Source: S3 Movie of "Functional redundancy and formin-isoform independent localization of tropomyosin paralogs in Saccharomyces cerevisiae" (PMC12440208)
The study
The authors tag the two tropomyosins of Saccharomyces cerevisiae, Tpm1 and Tpm2, which bind actin filaments, with a green fluorescent protein and ask where each one sits in living cells and what it does.

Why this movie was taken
It follows tagged Tpm1 during mating. A haploid MATa cell, otherwise wild type, expresses mNeonGreen-Tpm1 (green; labelled mNG-amTpm1, a version with an added Ala-Ser dipeptide to compensate for missing N-terminal acetylation). It was mixed with wild-type haploid cells of the opposite mating type (MATα), which carry no fluorescent tag. Cells were on an agarose pad or a coated glass-bottom dish. Three panels, left to right: green fluorescence, brightfield, merge. One frame every 2 min; the printed clock runs from 0 to 50 min. Scale bar 3 µm according to the movie caption. Other cells are partly visible at the edges.

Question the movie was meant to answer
Where is tagged Tpm1 in the cell during mating, and does its distribution or level change over time?

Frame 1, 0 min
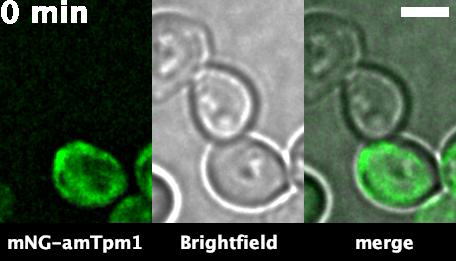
A budding yeast mating pair appears to be poised before fusion. The mNeonGreen-Tpm1 cell is MATa, and the unlabelled cell pressed against it is probably its MATα partner. From other work, each haploid senses the other's pheromone through a G-protein-coupled receptor, arrests in G1 and activates Cdc42 on the facing side. There the formin Bni1 nucleates actin cables, which tropomyosin coats and stabilises. Myosin V (Myo2) carries secretory vesicles along these cables, supplying membrane, wall material and later the enzymes that open the wall. Formin also builds an actin focus at the fusion site in fission yeast, so the movie can test whether Tpm1 concentrates at the equivalent place here.

At 0 min the two walls meet but remain distinct, and Tpm1 signal stops at the boundary, so there is no sign that the cytoplasms have joined. Tpm1 is already uneven: it is strongest along the cortex beside and near the contact, with patchy signal around the rest of the periphery and a diffuse cytoplasmic pool. The dimmer interior is probably vacuole or nucleus. This bias suggests polarisation toward the partner, though a single frame cannot exclude leftover polarity from an earlier bud site. Individual cables are not clearly resolved, and neither cell has an obvious long mating projection.

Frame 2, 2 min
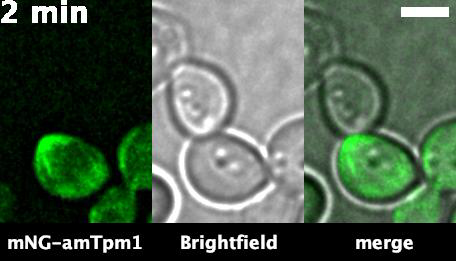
The MATa cell appears to be focusing its Tpm1-decorated actin on the partner-facing end. The separate bright patches seen beside and near the contact now form a more continuous cap that reaches under the contact, while the adjoining flank has dimmed. A linear streak runs from this cap back into the cell along one side, and is probably an actin cable or bundle of cables coated with Tpm1.

In other work, yeast cables grow and turn over within about a minute, so formins at the polarity site could rebuild the array in this interval. Redistribution of existing Tpm1 onto new filaments would suffice, without new synthesis. This favours active polarisation toward the partner over a static remnant of budding, but the pair shifted and a small focus change could exaggerate the cap. Tpm1 also persists at the opposite end and sides, so polarisation is incomplete. The partner remains unlabelled behind a distinct boundary, giving no sign of cytoplasmic mixing.

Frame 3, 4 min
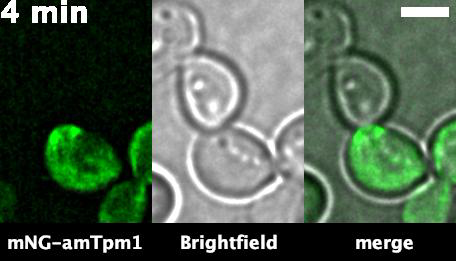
The MATa cell keeps its Tpm1-decorated actin biased toward the partner, but is remodelling it within that end. The cap seen at 2 min has resolved into two compact foci, one near each side of the contact, with weaker Tpm1 between them. The streak along the flank has also largely faded. My earlier reading of steady focusing into one cap was therefore premature.

Rapid cable turnover, with formins nucleating at shifting cortical sites, could produce this. In other work, the Cdc42 polarity patch wanders along the cortex before settling opposite a pheromone source, so the cell may still be searching. Two cable bundles ending beside the contact, or a small focus change through one curved cap, would look similar.

Tpm1 remains in a broad, mottled pool through the rest of the cell, so most of it has not been recruited. The partner stays unlabelled and the boundary intact, so there is no sign of fusion.

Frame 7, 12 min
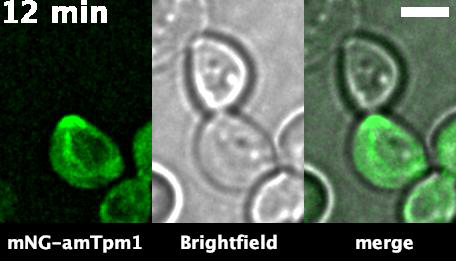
The MATa cell has now settled on one site facing its partner. The two foci seen at 4 min gave way to a single dense Tpm1 cap by 8 min, and the cap has stayed under the contact since, averaging 1.6 to 1.9 times the signal of the rest of the cell. The cell end tapers toward the partner beneath it. This persistence makes a budding remnant less likely and suggests that any searching by the polarity patch has ended. Formins held there by Cdc42 probably keep nucleating filaments that Tpm1 coats, and the tapering fits vesicle delivery building a short mating projection, although cell tilt could contribute.

The unlabelled partner also narrows to a blunter version of the same point over these minutes, so both cells are probably growing toward the shared contact, as expected if each responds to the other's pheromone. A focus change between 4 and 6 min may exaggerate this.

The cables behind the cap keep turning over: streaks change position between successive time points, and by 12 min a strong one runs from just below the cap along a dark compartment, probably the vacuole. A stable cap with changing cables implies continual renewal from a fixed source. Tpm1 remains through the rest of the cell and the cell's overall signal stays steady, so recruitment from that pool could suffice. The partner is still unlabelled, so there is no evidence of cytoplasmic mixing.

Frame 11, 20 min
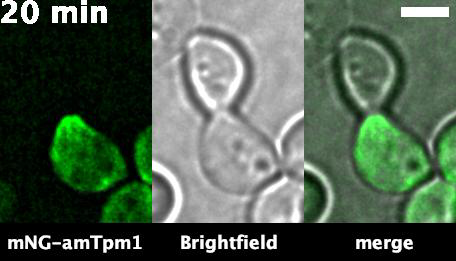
The MATa cell holds its polarity site at the partner contact, and its end tapers further into a short, blunt projection, matched by the partner's pointed end. The dense Tpm1 cap persists from 8 through 20 min, so the source of filaments stays put for at least 12 min. Streaks run back from the cap and are clearest at 18 min, as expected if formins at the tip feed cables along which myosin V delivers membrane and wall material.

At 20 min the cap is looser, its brightest core smaller than at 18 min but with more Tpm1 in short streaks through the tapered end. Overall it remains about twice as bright as the rest of the cell, so this is not a clear loss of polarity. Filaments may be moving from the cap into cables, or the focal plane may have shifted; one time point cannot separate these. The dark interior compartment also comes and goes, so my 12 min note probably credited too much of the streak change to cable turnover.

Smaller Tpm1 patches recur at the opposite end, so recruitment remains partial. The partner is still unlabelled, giving no evidence of cytoplasmic mixing.

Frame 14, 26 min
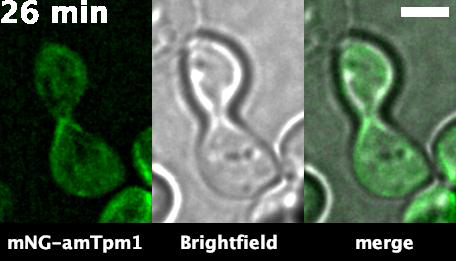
The two cells have fused, and tagged Tpm1 is now shared through the zygote. At 22 min the partner first shows faint signal while the MATa cell is still much brighter, so a pore opened between 20 and 22 min. By 24 min the partner has filled and the MATa cell has dimmed to a similar level. Neighbouring cells stay bright, which argues for dilution into the added cytoplasm over bleaching. New synthesis in the partner is unlikely this fast. Soluble Tpm1 should cross an open pore in seconds, so the partial filling at 22 min suggests a very recent or still narrow opening.

The broad cap has given way to a small focus at the neck at 24 min, with a streak along the partner's flank, probably transferred Tpm1 coating its actin cables. By 26 min streaks diverge from the neck into the MATa half. Formins probably persist at the fusion site, organising cables that could carry membrane to widen the neck.

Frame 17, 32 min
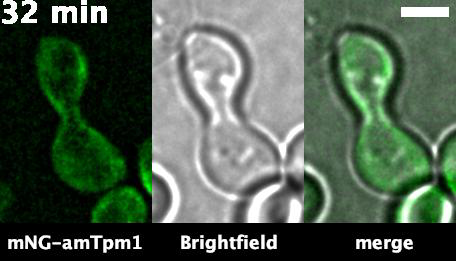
The zygote is remodelling its fusion neck into a wider passage, and Tpm1-decorated actin is shifting from a focus there to a looser distribution. At 28 min Tpm1 is still concentrated at the neck, now with streaks reaching into the partner half, so cables probably extend from the fusion site into both former cells. By 30 min the focus breaks into patches, and by 32 min Tpm1 mainly lines the two sides of a visibly broader neck. A focal shift at 32 min could exaggerate the widening.

Wall removal and membrane delivery along cables would explain this, with formins probably dispersing as the fusion site matures. At 32 min Tpm1 is also brighter along one partner flank and at the far corner of the MATa half, but one time point cannot establish new polarity sites.

The halves remain similarly bright, consistent with a fully mixed pool. Dark compartments in both halves could be vacuoles or nuclei; without a nuclear marker, karyogamy cannot be judged.

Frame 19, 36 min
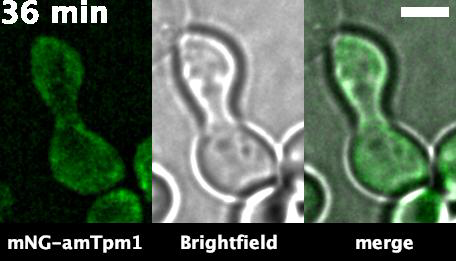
The zygote has no dominant polarity site at this stage: its Tpm1-decorated actin stays dispersed, and the fusion focus has not re-formed. At 34 min Tpm1 lines both sides of the neck and forms curved streaks through the MATa half. By 36 min the neck is dimmer inside, with a short streak remaining where one MATa flank meets it. Formin activity has probably become less concentrated at the fusion site while cables keep turning over. The neck stays open but does not clearly widen further.

The bright partner flank at 32 min fades by 34 min, so it was probably a transient cable or cortical patch. The far MATa corner remains only slightly brighter, too weak to call a future bud site.

Compartments with little Tpm1 now lie nearer the neck in both halves. Organelles may be moving toward the passage, but focus could contribute, and vacuoles cannot be told from nuclei. Both halves keep similar brightness, consistent with redistribution within a shared pool.

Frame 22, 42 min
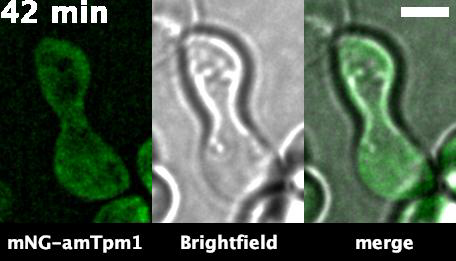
The zygote continues its pause between fusion and any new growth: Tpm1 stays spread through both halves and builds no lasting cap. At 38 min it lies in small patches along the partner's flank leading into the neck. These weaken by 40 min, when faint streaks run through the MATa half, and by 42 min the signal is smoother. Short-lived cables without a dominant formin site would explain this, with much of the Tpm1 probably soluble or on filaments too fine to resolve. In other work, zygotes usually bud first from the neck [PMC8703914], but no bud or pre-bud focus is visible here.

The angular junction between neck and MATa half gives way to a smoother contour, perhaps through continued wall remodelling. However, the MATa half changes focus, so tilt may account for this and for some loss of streaks.

Tpm1 fills the neck fairly evenly at 42 min, but the cell interior on either side of it is Tpm1-poor. The larger compartment lies in the neck-side part of the partner half; a smaller one sits just beyond the neck in the MATa half, flanked by streaks at 40 min. At 42 min the MATa interior near the neck carries only about half the signal of its far end. This pattern has lasted since 36 min, so organelles are probably being held near the passage, though vacuoles and nuclei cannot be told apart.

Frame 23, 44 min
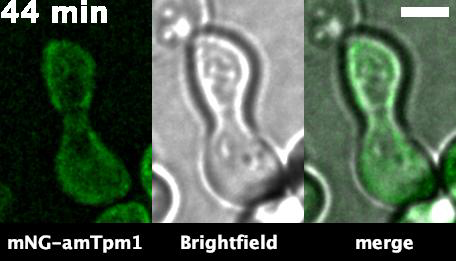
The zygote still has no dominant polarity site, but its Tpm1 is less even than at 42 min, so the actin array is probably still being remodelled. In the partner half, Tpm1 now lines much of the cortex around a dimmer interior. A short streak follows one flank from the neck into the MATa half. Formins scattered along the cortex could be assembling short-lived cables there, drawing on the shared Tpm1 pool. However, the brightfield shows that the focal plane has changed, especially in the MATa half, and a section nearer mid-cell would also sharpen the cortical signal.

The Tpm1-poor compartments on either side of the neck persist: the one in the MATa half, just beyond the neck, is more sharply outlined than at 42 min, and the other fills much of the partner half. The smooth signal in the rest of the MATa half at 42 min was therefore probably partly a matter of focus. These compartments could be vacuoles or nuclei. The neck stays open without clear widening since 42 min, both halves remain similarly bright, and no bud has appeared.

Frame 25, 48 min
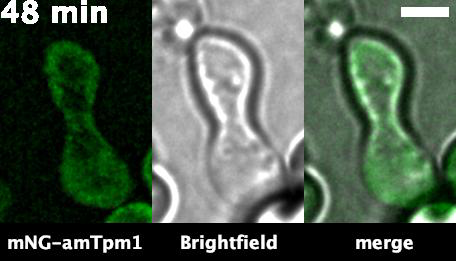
The zygote still has no dominant polarity site, but it keeps rebuilding a sparse actin array and its neck has become broader. Labelled cytoplasm across the neck now spans about 1.8 µm, against about 1.5 µm at 32 min and 1.2 µm just after fusion. The opening has therefore continued to widen slowly after the fusion focus dissolved, probably by wall remodelling that needs no dense Tpm1 focus; tilt could add to the change.

At 46 min Tpm1 mainly rims a large Tpm1-poor compartment in the partner half. By 48 min that region looks divided, with a faint oblique streak crossing the partner half toward the neck between two darker areas. This is probably a thin Tpm1-coated cable running between organelles, although a lobed vacuole with cytoplasm squeezed between its lobes would look similar. Fine streaks also pass through the neck, so some cables may span both former cells and could carry vesicles or organelles between them.

The far end of the partner half carries slightly more Tpm1 at 48 min, but it is diffuse and seen only once, so it is not a new cap. The MATa half turns smooth again as its edge leaves focus, so its loss of texture says little about actin. Both halves remain similarly bright, without a clear change in Tpm1 level, and no bud has appeared.

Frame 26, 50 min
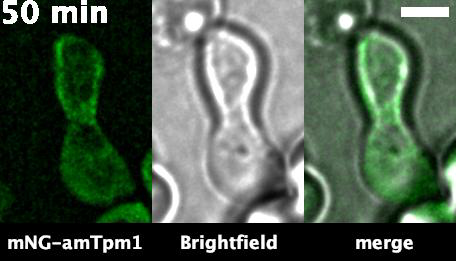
The zygote ends the movie still without a bud or a lasting polarity cap, while Tpm1 shifts toward the cortex of the partner half. Tpm1 there forms a sharper rim, strongest along one flank, and gathers in small patches on the partner side of the neck, so that this half is now slightly brighter than the MATa half. Formins could be assembling cables along this cortex and near the neck, where zygotes usually bud first in other work [PMC8703914]. However, a similar rim came and went earlier and the focal plane has changed again, so this is not evidence of a new bud site or rising Tpm1 level.

The oblique streak seen at 48 min is gone and the partner's Tpm1-poor interior looks continuous, which fits either a short-lived cable or an optical section through a lobed vacuole. The Tpm1-poor compartment just inside the MATa half remains.

Over the movie, Tpm1 concentrated at the contact before fusion, spread into the partner as the cytoplasms mixed, then dispersed as the fusion focus dissolved. The neck widened slowly, from about 1.2 µm to nearly 1.9 µm, mostly after that dispersal. The pair's summed Tpm1 signal in this view stayed within about 6% of its average throughout, so the main change was in where Tpm1 sat.

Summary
Mating yeast use formin-built actin cables, coated by tropomyosin, as tracks for myosin V to deliver membrane, wall material and wall-opening enzymes to the partner-facing site. That machinery is known from other work [PMC3718343]; here only Tpm1 is labelled. At 0 min the MATa cell already carried more Tpm1 near its partner. The bias was unsettled, forming a cap at 2 min and two foci at 4 min. From 8 to 20 min one dense cap stayed under the contact, about twice as bright as the rest of the cell, while streaks, probably cables, ran back from it and both cells tapered toward the contact. Cytoplasms joined between 20 and 22 min, when Tpm1 first appeared in the partner and the cap weakened, and both halves were equally bright by 24 min. A Tpm1 focus remained at the neck through 28 min, broke into patches at 30 min, and faded to the zygote's general level by 36 min. The neck widened slowly, from about 1.2 µm at 24 min to 1.5 µm at 32 min and nearly 1.9 µm at 50 min. Tpm1 stayed dispersed, with transient streaks and cortical rims, and Tpm1-poor compartments, vacuoles or nuclei, lay on both sides of the neck from 36 min. No bud or lasting new cap appeared by 50 min.

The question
The movie answers location clearly and level partly. Before fusion, Tpm1 concentrates at the partner contact, best shown at 12 min, with streaks and a broad pool elsewhere. After fusion it spreads into the partner, focuses briefly at the neck (24–28 min), then disperses (36 and 42 min). At 50 min it rims the partner half, but focus differs. Local level therefore rises and falls at the contact. Mean brightness in the MATa cell falls by about 40% between 20 and 24 min, as expected from dilution into the partner's cytoplasm, while neighbours stay bright. Signal summed over the pair in this view stays within about 6% of its average from 0 to 50 min, so redistribution explains the change without synthesis or loss. Whole-volume measurement would be needed to settle total Tpm1, and the brightest part of the cap is clipped in the display. With one pair and no actin marker, cable binding is inferred.

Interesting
1. Tpm1 streaks appear along the partner's flank by 24 min, within minutes of fusion. Incoming Tpm1 may exchange onto the partner's existing cables or coat new ones. Moderately sure of the streaks, unsure of the mechanism. Test: label the partner's cables with a second colour, image every few seconds, and photobleach single cables.

2. The Tpm1 focus outlasts the first cytoplasmic mixing by about 6 min, but most of the neck widening comes after it breaks up. The focus may therefore help the first opening, while later expansion relies on other machinery, such as the Fus2 ring that expands around the pore in other work [PMC4751553]. Fairly sure of the sequence, unsure of the role, and focus and tilt affect neck width. Test: image tagged Bni1 and Fus2 in volumes, and inactivate a conditional formin after fusion.

3. Tpm1 splits into two foci at 4 min before one cap stabilises by 8 min. The polarity patch may search or compete between sites before committing, as polarity clusters do in other mating yeast [PMC9027094]. Low confidence, since one curved cap could look split. Test: co-image Bem1 or Spa2 with Tpm1 in many pairs, including partners making little pheromone.

